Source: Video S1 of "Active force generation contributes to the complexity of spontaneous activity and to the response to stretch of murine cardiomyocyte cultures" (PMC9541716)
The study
The authors grow monolayers of ventricular heart muscle cells from newborn or fetal wild-type C57BL/6J mice, which are spontaneously active in culture. On stretchable electrode arrays they record electrical activity, with and without stretch, and test whether the myosin II inhibitor blebbistatin or the stretch-activated channel blocker streptomycin alters beating variability and the response to stretch.

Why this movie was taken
It is a check on the drug treatment used in the recordings (10 µmol/l blebbistatin there; the dose is not stated for the movie). One monolayer on the silicone elastomer PDMS is filmed through a microscope, with no fluorescent marker mentioned. Conditions follow one another in a single panel, named by a label at top left: control medium (Hanks' balanced salts solution), after blebbistatin, and upon washout. No external stretch is mentioned. Scale bar 100 µm. No clock is printed; frame interval and time between conditions are not stated, and many frames are repeats.

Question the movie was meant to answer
Do the cells move in each of the three conditions, and does the movement differ between them?

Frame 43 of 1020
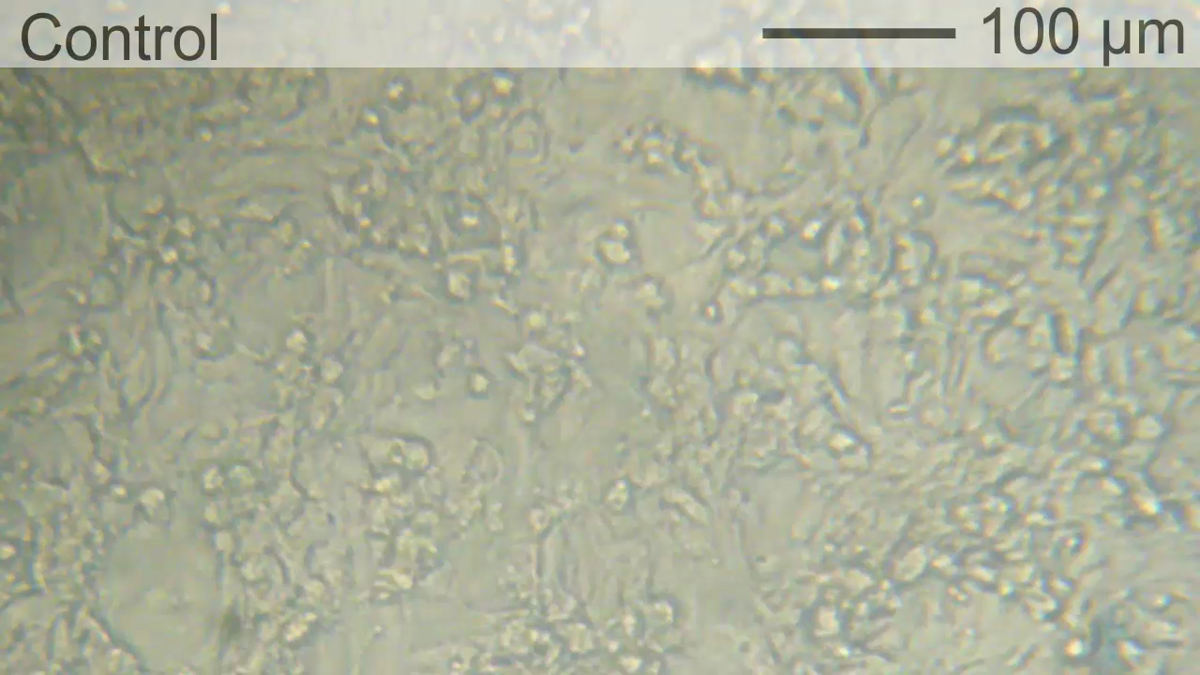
This is a sheet of newborn or fetal mouse ventricular muscle cells attached to soft silicone, and in control saline nothing has been added to block its contractile machinery. In such cultures, some cells depolarise spontaneously and gap junctions pass the action potential to their neighbours. Calcium entry then triggers calcium release from the sarcoplasmic reticulum, calcium binds troponin, and myosin II heads pull on actin, so each cell shortens and tugs on its neighbours and the substrate.

Blebbistatin acts at the last step: it holds myosin in a state that binds actin only weakly, and in other heart preparations excitation and calcium cycling largely continue. The movie therefore tests whether the drug stops motion, and whether washout restores it; without a voltage or calcium reporter, it can report firing only indirectly, through whatever shortening is left.

The layer is crowded but uneven. Flat, well-spread cells, perhaps including fibroblasts carried over from the heart, lie between thicker, ridged clusters about 50–100 µm across. The small, bright, rounded bodies are probably poorly spread or dying cells or blebs, which could be carried passively by contracting neighbours. The cells follow a title card and are already moving: between the clip's opening moment and this frame, groups across the field shift together by well under a micrometre, as they would early in a beat. One such movement does not yet show a rhythm.

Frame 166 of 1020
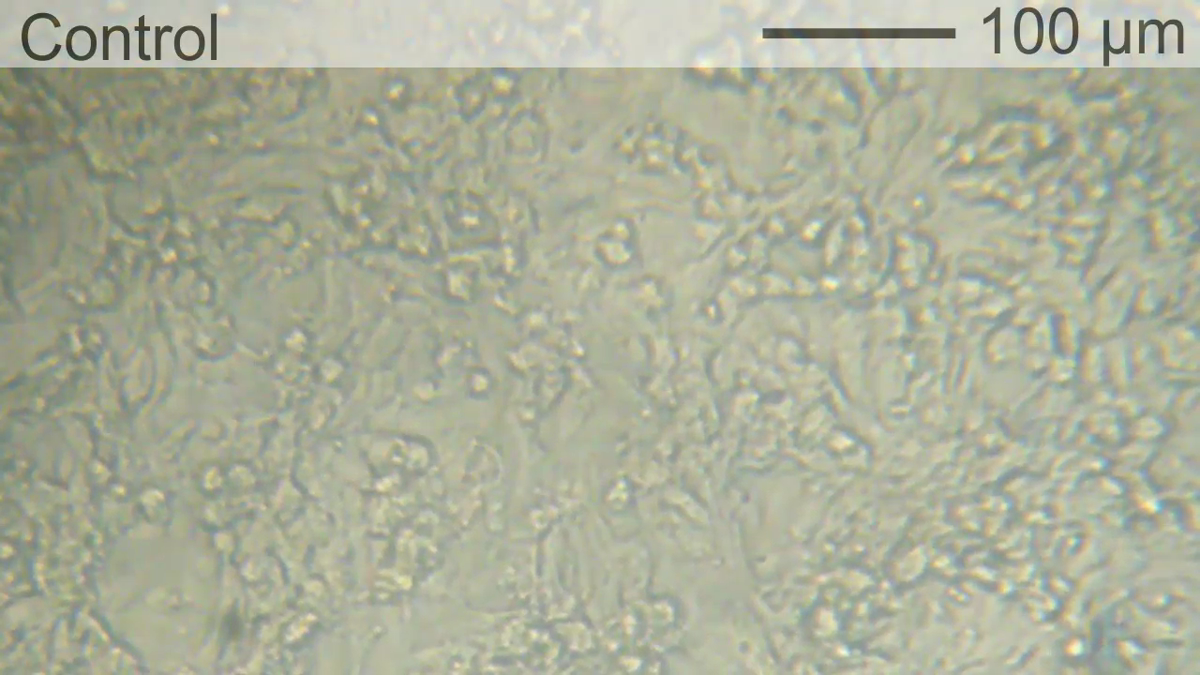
The monolayer is beating. Cell groups across the whole field shorten and recoil together, about once every 10 frames, giving some 13 beats over this stretch. The movement is small, about half a micrometre on average and a micrometre or slightly more in the most mobile groups, so it is easy to miss unless successive moments are compared. Frame 166 falls just after a beat, as the cells relax.

The shortening is not a uniform shrinkage. Patches tens of micrometres wide draw inward, while the regions between them are stretched by about as much. That is what a sheet fixed to its substrate should do: strong cells pull in, compliant neighbours give way, and the total area hardly changes. The same groups move in the same directions on every beat.

Distant parts of the field contract within a fraction of a frame of each other, which suggests that a propagated action potential, passed through gap junctions, triggers them. Between beats the cells return to their starting positions. In cardiomyocytes generally, calcium is taken back into the sarcoplasmic reticulum or exported by the sodium–calcium exchanger, myosin lets go, and elastic recoil restores length. This rhythmic motion is the reference against which blebbistatin can be judged.

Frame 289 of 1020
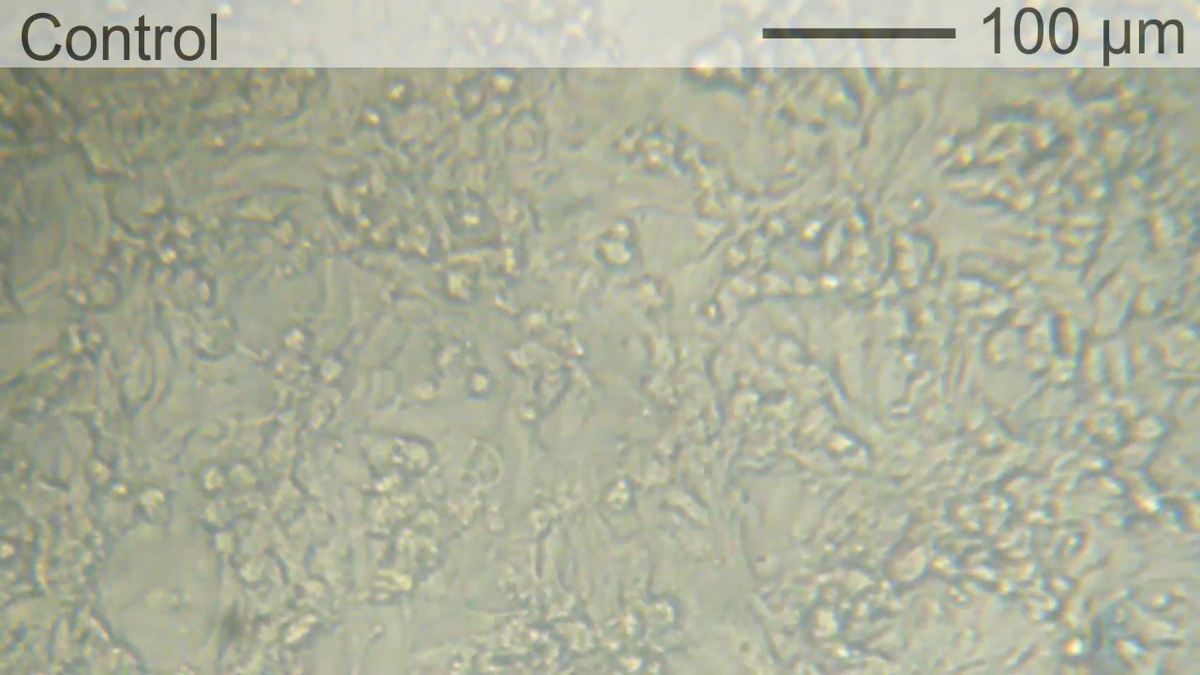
The monolayer keeps beating in control saline, with about 12 further beats at much the same spacing and strength. The same cell groups draw inward each time and recoil to the same positions, and frame 289 catches them relaxed between beats. A pattern this repeatable suggests that the whole field follows one rhythm, although the site of the pacemaker cannot be seen.

Relaxation is complete within what can be resolved: resting positions do not creep from beat to beat, so the sheet shows no contracture. In cardiomyocytes generally, calcium overload or ATP loss can leave cross-bridges attached, so cells stay shortened and may round up or tear from their neighbours. None of that is visible, which suggests that calcium is cleared after each beat and that cell junctions and attachments to the silicone are holding.

One exception to the stable layout is a bright body only a few micrometres across, which creeps slowly over the sheet by a few micrometres. It is probably a loose fragment nudged along rather than a contracting cell, because its movement is one-way while its neighbours return after every beat.

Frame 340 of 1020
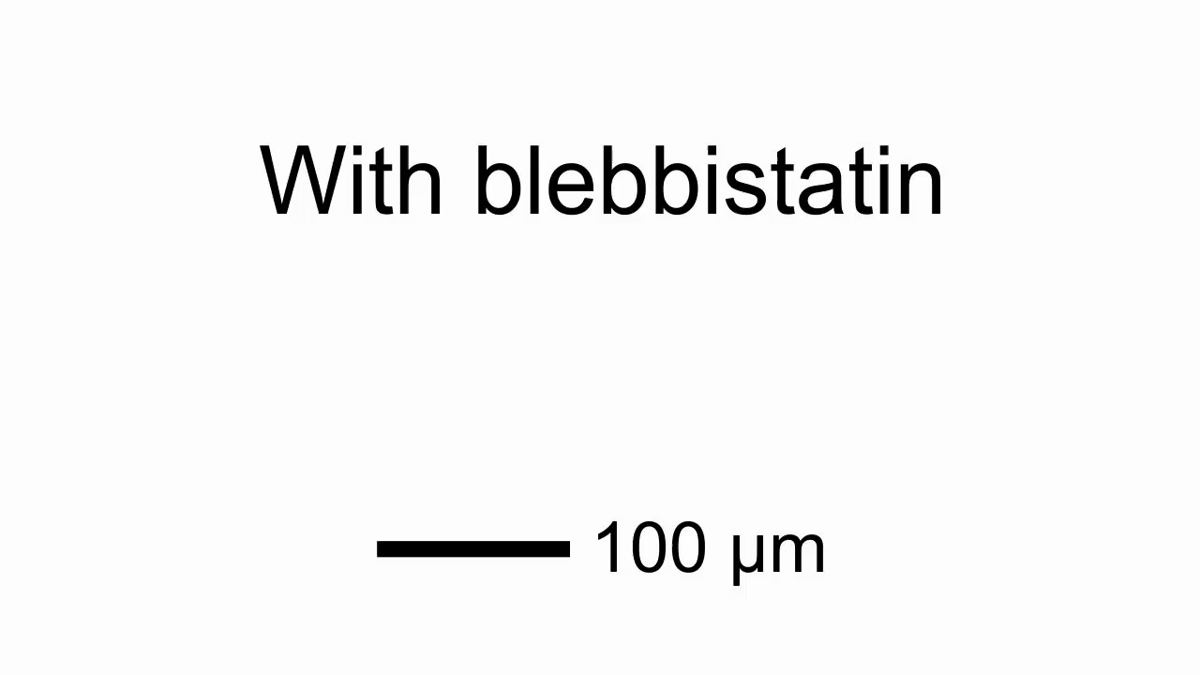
The monolayer finishes its control period still beating: about five more contractions pass, as large and as widely shared as the earlier ones, and the last control views show it relaxed. Over the whole period about 30 beats have gone by without obvious weakening, so the cells were not running down before the drug. Control contraction is therefore established.

The movie then cuts to a title announcing blebbistatin, so no cells are visible and their response to the drug can't yet be judged. The unstated gap also hides the drug's entry and onset.

Blebbistatin is known to enter cells and bind myosin II, slowing phosphate release and so the step into strong, force-producing actin binding. It also inhibits non-muscle myosin II, so any fibroblasts might lose resting tension and change shape over a longer exposure. I would expect weaker or absent twitching with the layout largely kept; stillness alone would not show that electrical activity had stopped.

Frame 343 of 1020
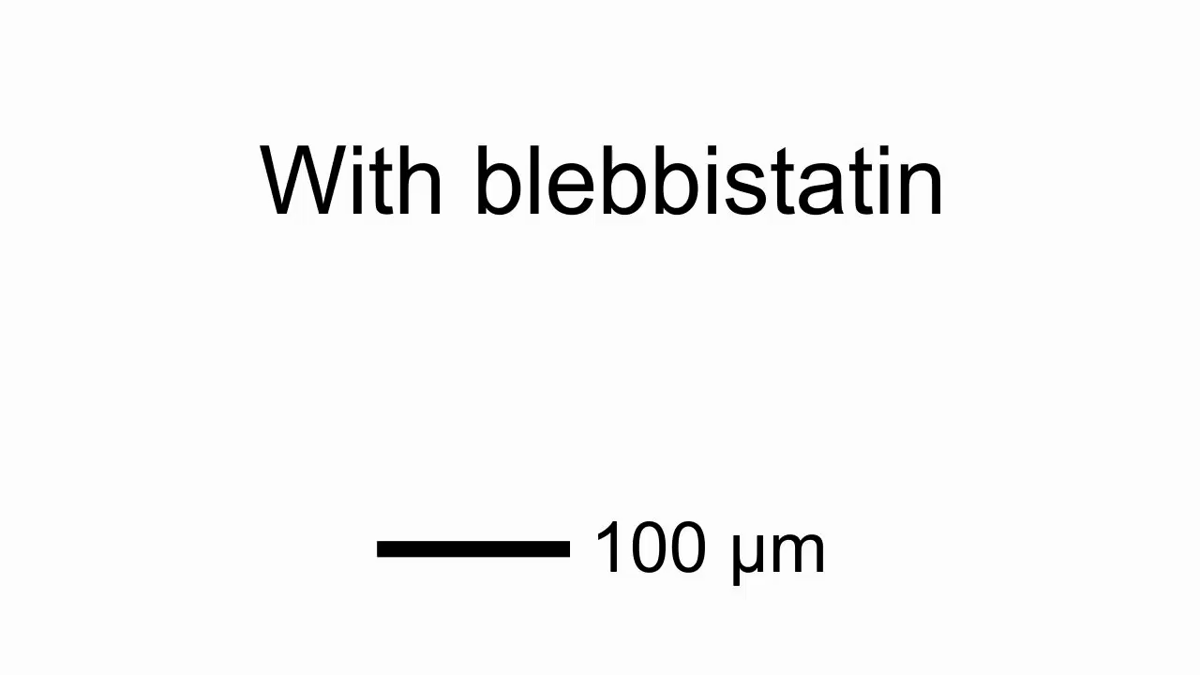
The heart cells are still out of view behind the blebbistatin title, so this interval says nothing about whether they beat, rest or change shape. The drug's effect remains untested here.

When the monolayer returns, two comparisons will matter. Displacements as large and as frequent as in control would mean that enough myosin still cycles to shorten the cells. A nearly still sheet would fit myosin block, because the same cells were beating before the cut; a weaker twitch would suggest partial block, with excitation still reaching the filaments. Recovery of motion on washout would strengthen the case that the drug was responsible, since blebbistatin binding is known to be reversible.

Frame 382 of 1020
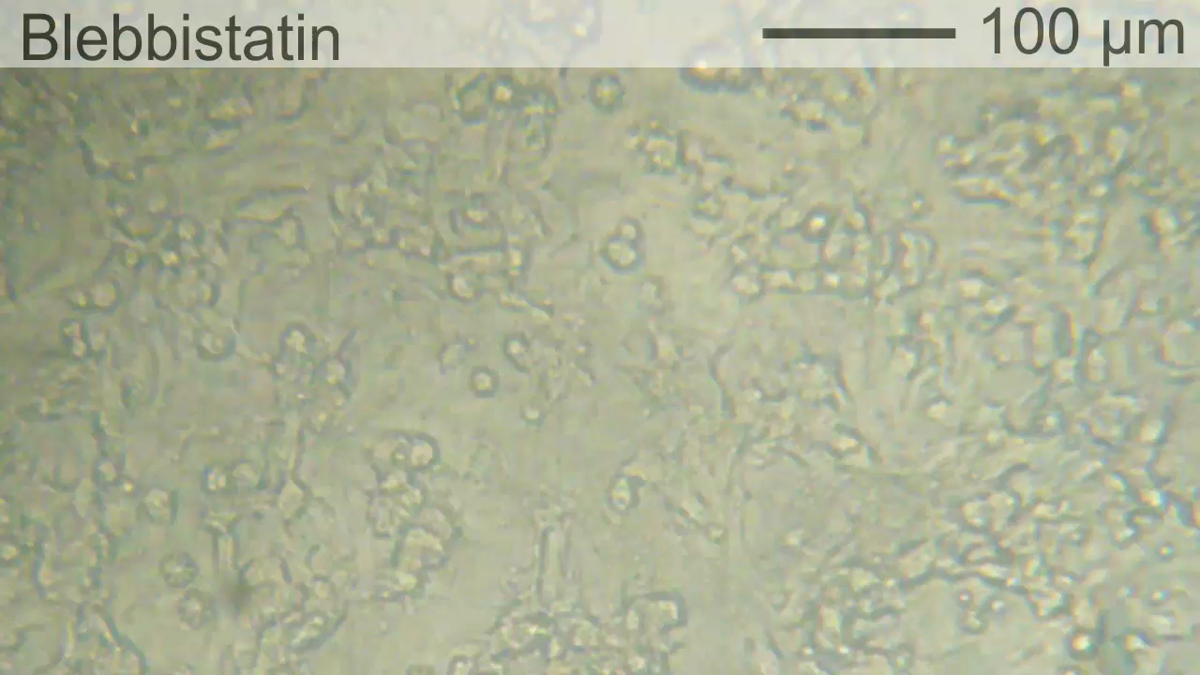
The heart cells, now in blebbistatin, are still an attached, spread layer, so exposure up to this point has not made the sheet round up wholesale or peel away. Thick, folded clusters still alternate with flat cells. That fits a drug that blocks myosin's force stroke while leaving cell junctions and adhesions to the silicone largely in place. This first view under the drug gives a reference position, but one moment cannot show whether the cells twitch.

The layout is not identical to control, however. Two granular, rounded cells, each about 20 µm across, now sit on a patch that was smooth before the cut; they may have settled there or rounded up in place. Many clusters have shifted by about a micrometre relative to one another, and some fine lines on the flat cells have faded. Loss of resting myosin tension could do this, but so could handling, elapsed time or focus.

The rounded bodies help refine an earlier reading. Many are about 10–20 µm across, and they are present in the drug. Blebs are usually smaller and are driven by myosin II squeezing the cell cortex, which blebbistatin suppresses, so most of these are more likely whole, poorly spread or dying cells.

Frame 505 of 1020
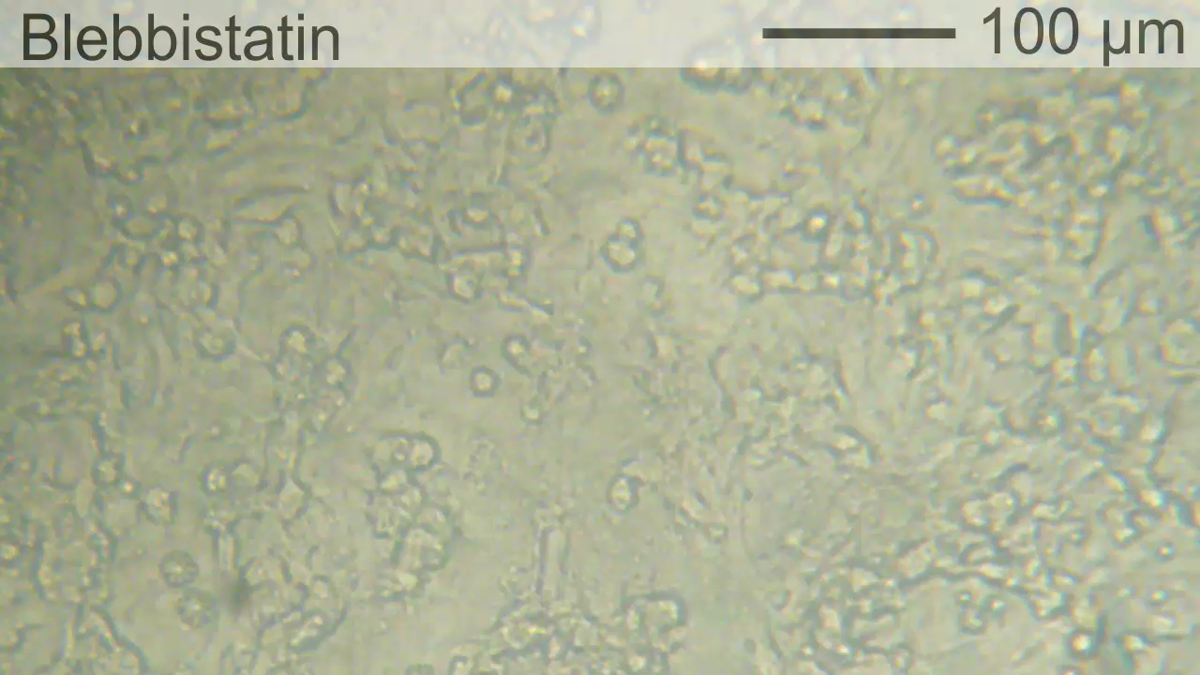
The monolayer looks still under blebbistatin, in clear contrast to the control beats. Displacement has fallen to roughly a tenth of its control size, which is what block of myosin's force-producing step should give. Because the same sheet was beating before the cut, the loss of motion fits a drug effect, although handling in the gap and the lack of a vehicle control leave other causes possible.

Block is probably not complete. A very faint movement remains, about 0.05 µm on average and under 0.2 µm in most places. It recurs roughly every 15 frames, moves the same groups in the same directions as the control beat, and is shared across the field. It is most likely a residual twitch from the few myosin heads still able to pull; its exact size is uncertain because it is near the limit of the video.

If so, action potentials and calcium release must still be occurring, which fits a block downstream of both. The beats are more widely spaced than in control, provided the clips play at the same speed; drug, temperature or time could slow pacemaking. Removing most of the twitch would also remove the tugging that beating cells exert on their own stretch-sensitive channels, a possible further influence on rhythm that these views cannot test. The cells show no progressive change of layout.

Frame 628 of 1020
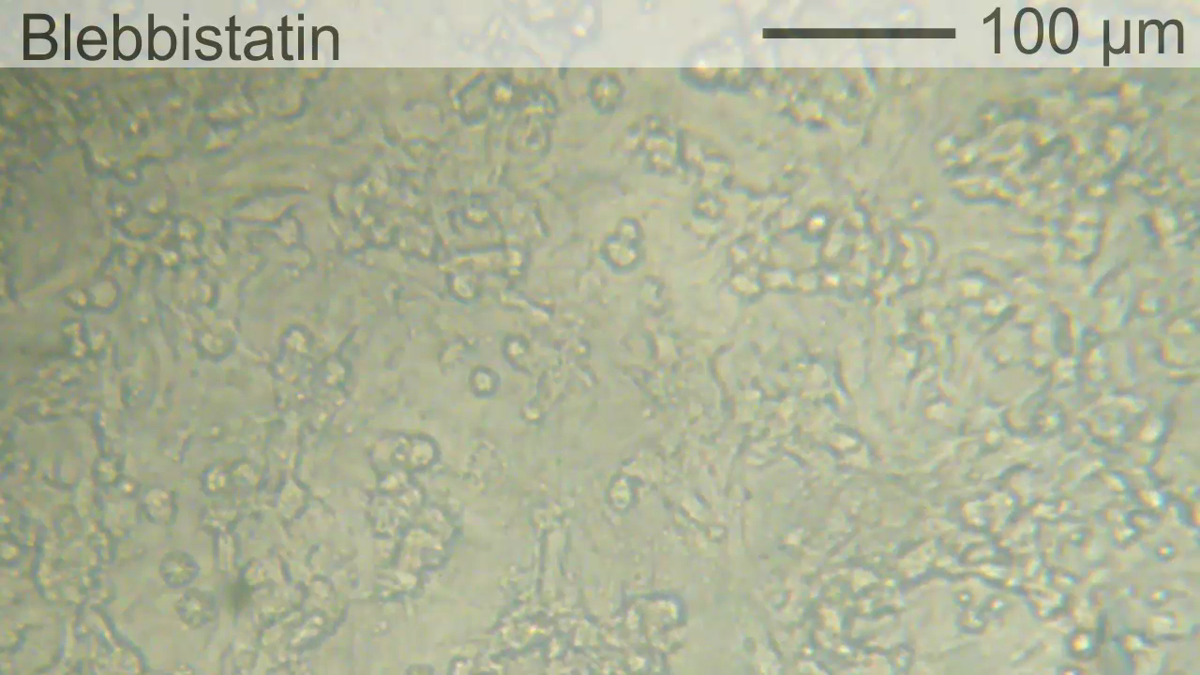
The monolayer remains attached in blebbistatin and still to the eye, while the faint shared movement continues at about a tenth of control size, about eight times in this stretch. Folded clusters, rounded cells and the flat cells between them keep their spacing. The block therefore neither deepens to complete stillness nor visibly wears off, as if the fraction of working myosin has reached a steady level.

The steadiness adds one point. Light below about 500 nm converts blebbistatin and generates reactive oxygen species that damage cells (PMC4886532), so microscope illumination could in principle release myosin or injure the sheet. I see neither a return of large beats nor new rounding or detachment, so nothing here suggests loss of block or light damage during this stretch.

The residual twitch suggests that the cells are still firing, since the block lies downstream of calcium release. With beating shown in control and strongly reduced here, washout becomes a fair test of whether the loss is reversible.

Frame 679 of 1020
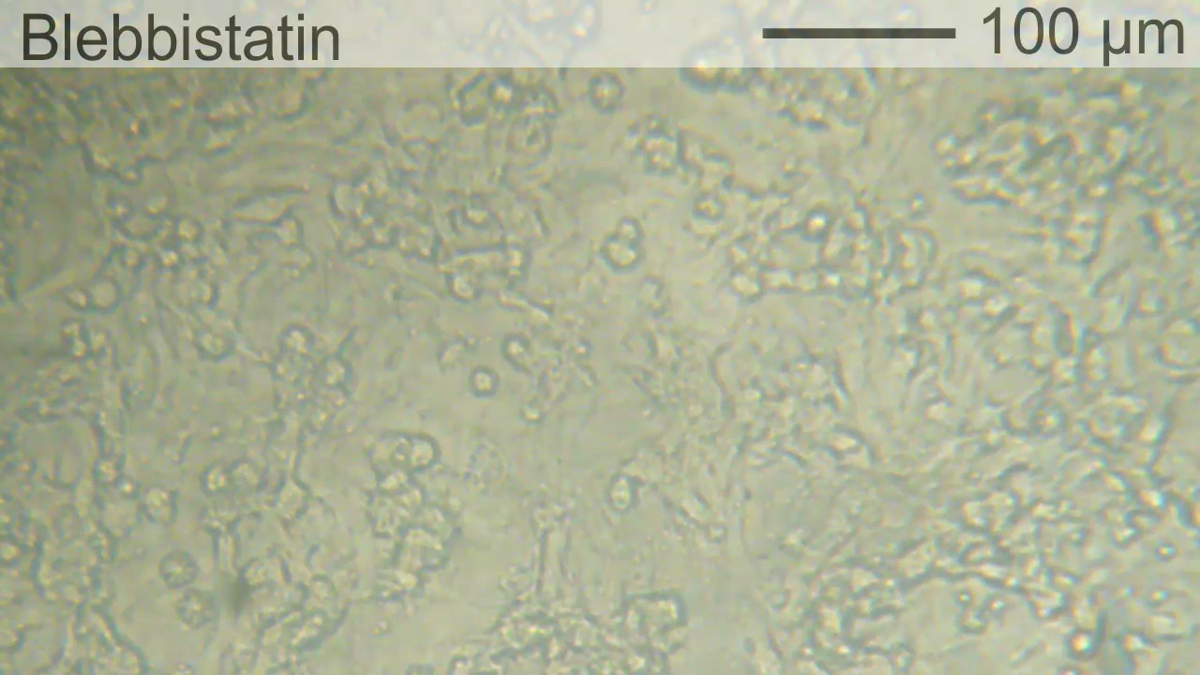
The monolayer stays attached in blebbistatin, with contraction still strongly suppressed. Its thick clusters, rounded cells and flat cells hold their spacing, and only the faint, widely spaced movement of the control groups persists. No large shortening and recoil returns, so the block holds to the end of the drug clip.

The same cells persist through this drug exposure, so the loss of beating is not explained by cells visibly detaching or being lost during filming. The residual twitch also suggests that they are alive and excitable, and that the machinery needed for recovery is in place. Blebbistatin binds myosin non-covalently, so as it leaves the cells, heads should again release phosphate and pull on actin whenever calcium rises. Recovery may be slow in practice: the drug is poorly soluble and tends to stick to surfaces, which makes complete washout difficult (PMC4886532), and silicone can take up small hydrophobic molecules. A weakly moving sheet after washout could therefore mean retained drug as readily as injury.

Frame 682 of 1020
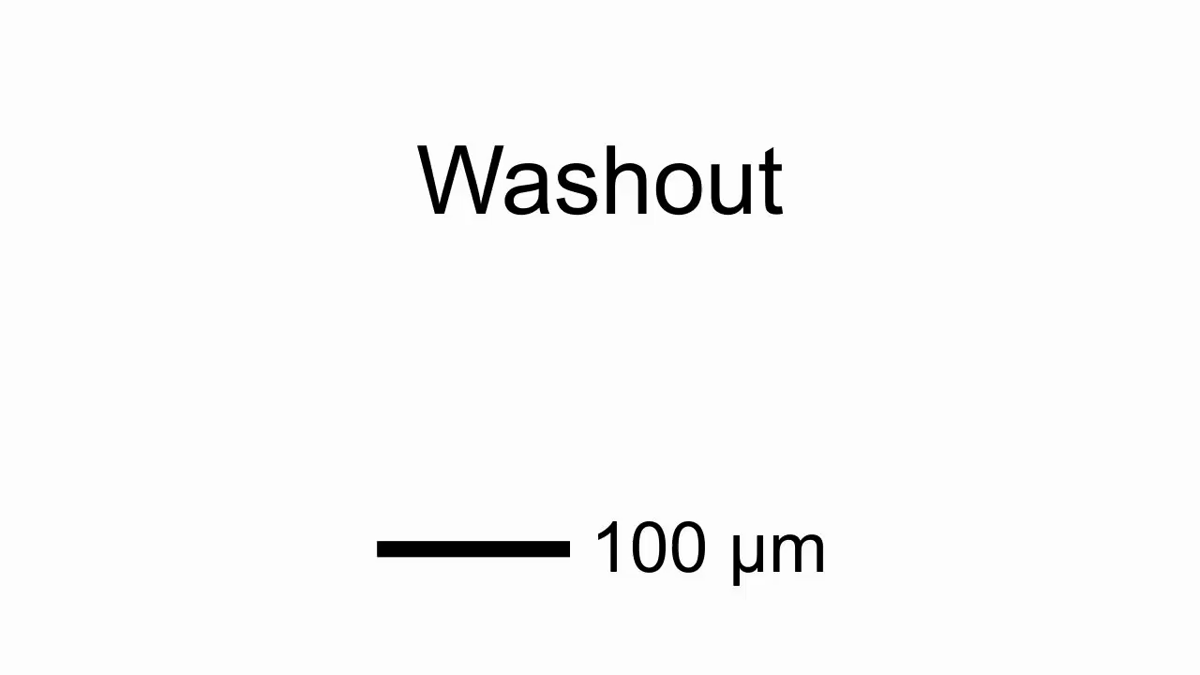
The heart cells are out of view behind the washout title, so this interval shows nothing of their recovery. The cut also hides the solution change and how long the drug had to leave. The blebbistatin period ended with the sheet attached and its contraction reduced to a faint remnant of the control beat.

When the cells return, the size and form of any motion will matter. A recovered contraction should again draw the control groups inward by about half a micrometre or more, then let them recoil to the same positions, repeatedly. Rinsing could instead shift loosely held rounded cells or the whole field, without that return. Small twitches would mean that only some myosin heads are free, because the force of a beat depends on how many can bind actin. Beat rate is set mainly by the membrane and calcium cycling, so it need not recover in parallel.

